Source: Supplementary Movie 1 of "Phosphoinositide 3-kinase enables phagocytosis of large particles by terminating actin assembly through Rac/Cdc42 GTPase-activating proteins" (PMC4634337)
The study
The authors study how macrophages take up antibody-coated particles of different sizes through Fcγ receptors, and test what PI3K, Rho-family GTPases and their regulators do to the actin cytoskeleton in this process.

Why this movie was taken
It is the live recording of large-particle uptake without PI3K inhibitor; the caption names no drug, and the matching figure used vehicle (DMSO). RAW 264.7 mouse macrophages express Lifeact-mRFP, which labels filamentous actin (shown in grey; brighter means more F-actin). They were given 8.3 µm polystyrene beads coated with human IgG immediately before imaging at 37 °C by spinning-disk confocal microscopy. Single panel, opening with a title card. The beads are not shown in a separate channel; the caption says they are marked with a star, and a red arrow marks a site the authors point out. Frames about 10.3 s apart; the clock at lower right, apparently min:s, ends at 10:00. No scale bar is visible in the frames supplied; the bead diameter gives the scale.

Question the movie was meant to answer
Where is F-actin in the cell when it meets a large bead, and how, if at all, does its distribution change over time?

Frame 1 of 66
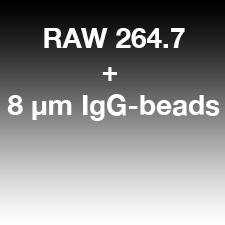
RAW 264.7 macrophages engulf antibody-coated targets through Fcγ receptors, which bind the Fc portion of IgG and cluster where the membrane touches the particle. In Fcγ receptor phagocytosis generally, Src-family kinases then phosphorylate the receptors' ITAM motifs and recruit Syk. Downstream, the Rho-family GTPases Rac and Cdc42 activate WAVE, WASP and Arp2/3, and the branched actin they nucleate pushes a cup of membrane up and around the target, fresh receptors engaging IgG as it advances. PI3K makes PIP3 in the cup membrane, and other work finds it is required for particles larger than about 3 µm (PMC7304309).

An 8.3 µm bead is therefore a severe test: covering it takes over 200 µm² of membrane and a long advance of the actin front. The cell may have to dismantle actin behind that front, both to recycle monomer and to let the bead sink in, perhaps by switching the GTPases off at the cup base. Lifeact-mRFP will show where filaments gather and whether they persist, though not which regulator is responsible.

This frame is only the title card, naming the cells and beads. No cell is visible, so contact, receptor engagement and the starting actin distribution cannot yet be judged.

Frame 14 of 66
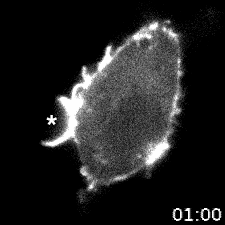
The macrophage has already bound the bead and is building a phagocytic cup around it: by 1:00, dense F-actin lines the concave contact and continues into two arms hugging the starred bead. Clustered Fcγ receptors are probably driving Arp2/3-dependent assembly here, since Lifeact is far brighter than along most of the thin cortex. The base is still filled with actin, so clearance behind the front has not visibly begun, although saturation hides any modest difference between base and arms. One arm has reached roughly the bead's midline while the other is shorter, suggesting that local receptor engagement advances each side independently.

Actin-rich ruffles beside the cup and a dense patch on the far side show that assembly is not confined to the bead; their cause is unclear. This cell section is nearly four bead diameters long, about 32 µm, so the bead is small beside the spread cell but still demands a large membrane advance.

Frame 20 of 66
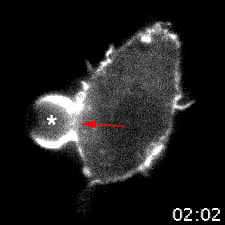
The macrophage is now dismantling actin at the cup base while still building it at the advancing rim, so assembly and disassembly run together in different parts of one cup. The continuous F-actin band beneath the bead becomes patchy by about 1:31 and fades to a diffuse haze at the arrow by 2:02, whereas both arms stay saturated; bleaching would not spare them. The lagging arm advances roughly 4 µm in this minute and catches up, and both tips pass the bead's midline.

Clearance therefore starts before the cup closes and before the bead visibly sinks inward. Local Rac/Cdc42 inactivation, perhaps through PI3K-dependent recruitment of GAPs, could stop nucleation there while existing filaments turn over, freeing monomer for the rim; Lifeact alone cannot show this. Some remaining haze may be out-of-focus cup actin.

Neighbouring ruffles and the far-side patch also shrink, while a curved protrusion emerges on the opposite side, perhaps a ruffle or another cup.

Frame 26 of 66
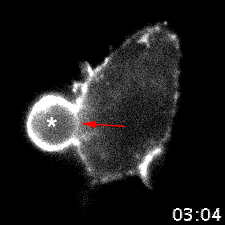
The macrophage now brings its cup rim together over the bead's outer pole while the base stays cleared, completing a reversal of the starting pattern. Faint actin bridges the gap between the arms by about 2:33, forms a continuous thin shell by 2:44, and thickens to saturation by 3:04. Receptors meeting fresh IgG probably keep driving nucleation at this front. One optical plane cannot show whether the membranes have fused and sealed the phagosome.

At the arrow only a faint line remains, flanked by bright shoulders where the cup joins the cell body. Nucleation there is probably still suppressed despite continued bead contact, yet the bead has barely moved inward, so clearing the base is not enough by itself for immediate internalization.

Ruffles beside the cup regrow and curl, while the curved protrusion opposite retracts. The far-side actin patch becomes a concave arc with an extending arm; its bead-like curvature suggests a second cup on an unmarked bead.

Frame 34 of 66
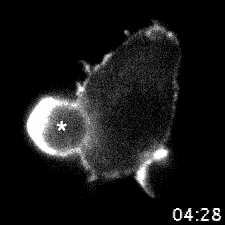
The macrophage is now drawing the bead inward while gathering F-actin into a thick cap behind it. From about 3:15 to 4:28 the bead moves roughly 1.5-2 µm into the cell body and the cleared base bows inward with it. The cup's outer edge hardly moves, so actin fills the widening space between membrane and bead, though saturation and blur exaggerate its thickness. Polymerization there probably pushes the bead, perhaps helped by myosin contraction; Lifeact cannot separate them.

Clearance also spreads up the cup walls: the bright shoulders and flanks fade to thin rims by 4:17, while the cap stays intense. Actin shutdown is therefore probably following the front outward. With the base depleted, the cortex there should resist less, consistent with clearance preparing for inward movement. A faint rim and cytoplasmic haze remain at the base, and sealing is still unresolved.

The likely second cup grows a dense knob at one arm tip, with a dimmer stretch behind it, but its base remains actin-rich.

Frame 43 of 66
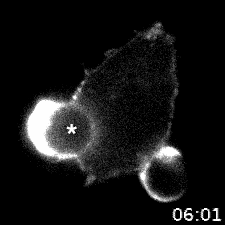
The macrophage is wrapping its second target, and this cup repeats part of the first one's sequence. Between 4:28 and 6:01 the lower arm runs about another 5 µm around an unlabelled round object, so actin covers some 70% of the outline and leaves only a faint rim on the outer side. Its curvature matches the starred bead's diameter, which strengthens the reading of a second bead. As the arm advances, the stretch facing the cell body thins and dims into haze while the other arm's dense knob broadens. The base therefore partly clears in step with rim advance, which argues for a local programme tied to each cup; shared PI3K-dependent shutdown remains a guess.

The starred bead keeps sinking, but by only about 1 µm, slower than before. The cap behind it stays saturated and its outer edge stays put, so F-actin there is probably being sustained, though its turnover is invisible. Bright actin also reaches along one flank to the neck, so clearance is not simply sweeping outward. Meanwhile Lifeact in the cytosol has fallen steadily as both cups grew, and ruffles beside the first cup shrink. The cups are perhaps drawing reporter and monomer out of the cytosol, but bleaching must account for part of the loss.

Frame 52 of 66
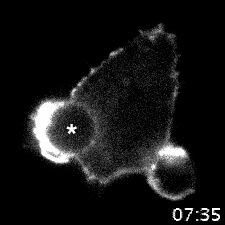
The macrophage is now taking down the actin cap behind the starred bead. The cap thins by about a third, from roughly 3.8 to 2.5 µm, mostly after 6:43, and more from its outer edge than from the face against the bead. The whole cell, both beads included, slips about 0.7 µm between 6:12 and 6:32, so the cap's displacement then is not retreat; the thinning is measured across the cap itself. The bead otherwise barely moves, so this is not simply continued sinking: the cap probably loses filaments faster than it gains them, or contracts onto the bead. Cytosolic Lifeact stops falling near 6:50 and begins to rise as the cap shrinks, which bleaching cannot produce. As the cap thins, its outer surface turns ragged and a flap of F-actin lifts from one flank, leaving a dim gap by 7:04, perhaps surplus membrane ruffling as the cup shrinks. The base keeps its faint rim, so actin does not rebuild there.

The second cup has stalled. Apart from the shared slip its bead moves only about 0.5-0.7 µm, the lower arm dims and its tip flares outward without advancing, and the outer side gains no bright rim. The opposite knob flattens but stays dense, while the base remains patchy.

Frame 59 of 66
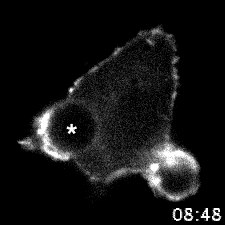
The macrophage is now disassembling much of the remaining F-actin behind the starred bead. The cap thins from about 2.5 to 1.2 µm, loses saturation in places and withdraws from one flank. The glow across the bead, probably from actin above and below the plane, also disappears. The bead stays put and the base rim nearly vanishes, so the cell no longer appears to be pushing it inward. Bleaching cannot explain this, because the second cup brightens in places and cytosolic Lifeact keeps rising as the cap shrinks. That rise suggests that reporter, and probably actin, is returning to the cytosol, though a focus change could contribute. Nucleation in the cap has probably fallen below filament turnover, extending to the outer pole the clearance that began at the base. That would suit a closed phagosome shedding its actin coat, though sealing remains unproven. Meanwhile a pointed F-actin structure appears beyond the cap from 7:45, separated from it by a dim gap. It mostly brightens in place, its tip advancing only about 1 µm by 8:27 as the cap draws away, so it is perhaps a membrane fold entering focus or left outside the shrinking cup.

The second cup's stall was temporary: from 7:56 its dense knob spreads along the bead's outer side, and by 8:48 a thin F-actin outline encircles the bead in this plane. Bright foci build at its neck, however, so this base is not clearing as cleanly as the first.

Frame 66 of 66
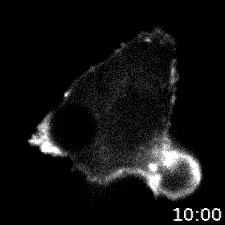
The macrophage ends with the starred bead lodged in its periphery, bare of F-actin on the cell-body side, while the outer cap contracts into a compact wedge. The wedge's total Lifeact signal falls by about another third, so net disassembly continues. The pointed protrusion pulls back about 2 µm, the gap beneath it fills by 9:29, and dense actin gathers low in the wedge by 9:50 as the upper flank thins. Some filaments are therefore redistributed or newly built even as others are lost, perhaps with myosin gathering the surplus folds. The bead stays still, so this actin no longer measurably drives it inward.

The second cup keeps assembling: its outer wall saturates by 10:00, so cell-wide bleaching or monomer shortage is not what limits the first. Its neck remains packed with actin and its bead has not sunk in, consistent with base clearance aiding entry, though this cup is also younger. Overall, actin begins beneath the bead, clears there as the rim advances, then persists longest at the outer pole. Which regulators switch it off, and whether the phagosome has sealed, remain unseen.

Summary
The macrophage grips an IgG-coated bead through Fcγ receptors, which in other work drive Rac/Cdc42 and Arp2/3-dependent actin assembly. By 1:00 F-actin lined the bead contact and two unequal arms. By 2:02 the base had lost much of its actin, most visibly after 1:31, while the lagging arm had advanced about 4 µm since 1:00, so assembly and disassembly ran together in one cup. Actin bridged the outer pole by 2:33-2:44 and saturated by 3:04. From 3:15 to 4:28 the bead moved 1.5-2 µm inward as a thick actin cap filled in behind it, and inward movement then slowed. From about 6:43 the cap thinned, and by 10:00 a compact wedge remained outside a bead with no clear rim on its cell-body side. Cytosolic Lifeact fell while the cups grew and rose again from about 6:50 to 9:00 as the cap shrank. A second, unmarked round target of the same diameter, probably another bead, was thinly outlined by actin in this plane by 8:48, but its neck stayed actin-rich. Turnover, myosin contraction and localized GTPase shutdown are plausible causes, but none was measured here.

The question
F-actin first fills the base and arms of the cup (1:00). It then clears from the base at the arrow while staying dense in the arms (1:31-2:02, frame 20), closes over the outer pole (2:33-3:04) and forms a cap there (4:28, frame 34). The cap shrinks late (6:43-10:00, frames 47-66). The movie answers the question clearly for this cup in this plane: actin redistributes from base to rim to outer pole, and the base clears before visible closure. Generality is only partly supported, since this is one cell and the second cup cleared incompletely. The movie alone does not show PI3K dependence, regulators or membrane sealing. In the companion movie with the PI3K inhibitor LY294002, the base stays dense and the arms fail to surround the bead through 8:06, which supports a need for PI3K.

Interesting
1. Base clearance preceded substantial inward movement by about a minute or more. Clearing may permit entry, with force coming later from the outer cap. I am confident of the order, but not of the cause. GTPase shutdown is one candidate. Other work ties clearance to PI(4,5)P2 hydrolysis by phospholipase C, occurring even when Rac is forced on (PMC7304309), and finds slightly more base actin when myosin II is inhibited (PMC8585483). Imaging myosin II, and inhibiting myosin or Arp2/3 acutely after clearance, would separate push from contraction.

2. Two cups in one cell behaved differently: the second stalled from about 6:43, resumed from 7:56 and kept a bright neck at 10:00. It resumed while the first cap was dissolving and cytosolic Lifeact was recovering, so the cups may share a limited actin pool. Alternatively, shutdown may be controlled separately in each cup, or the second cup may simply be younger or cut by the plane differently. I am moderately sure they differ; the link between them is a guess. Longer volumetric imaging with PIP3 and Rac/Cdc42 sensors and a volume marker would test this.

3. The cap outlasted apparent closure by minutes, became ragged, acquired a pointed protrusion and contracted into a wedge. It may gather surplus membrane, or the phagosome may remain open there. I am sure of the persistence but unsure of its function. A membrane marker with pulses of an outside-accessible anti-IgG label would test sealing.

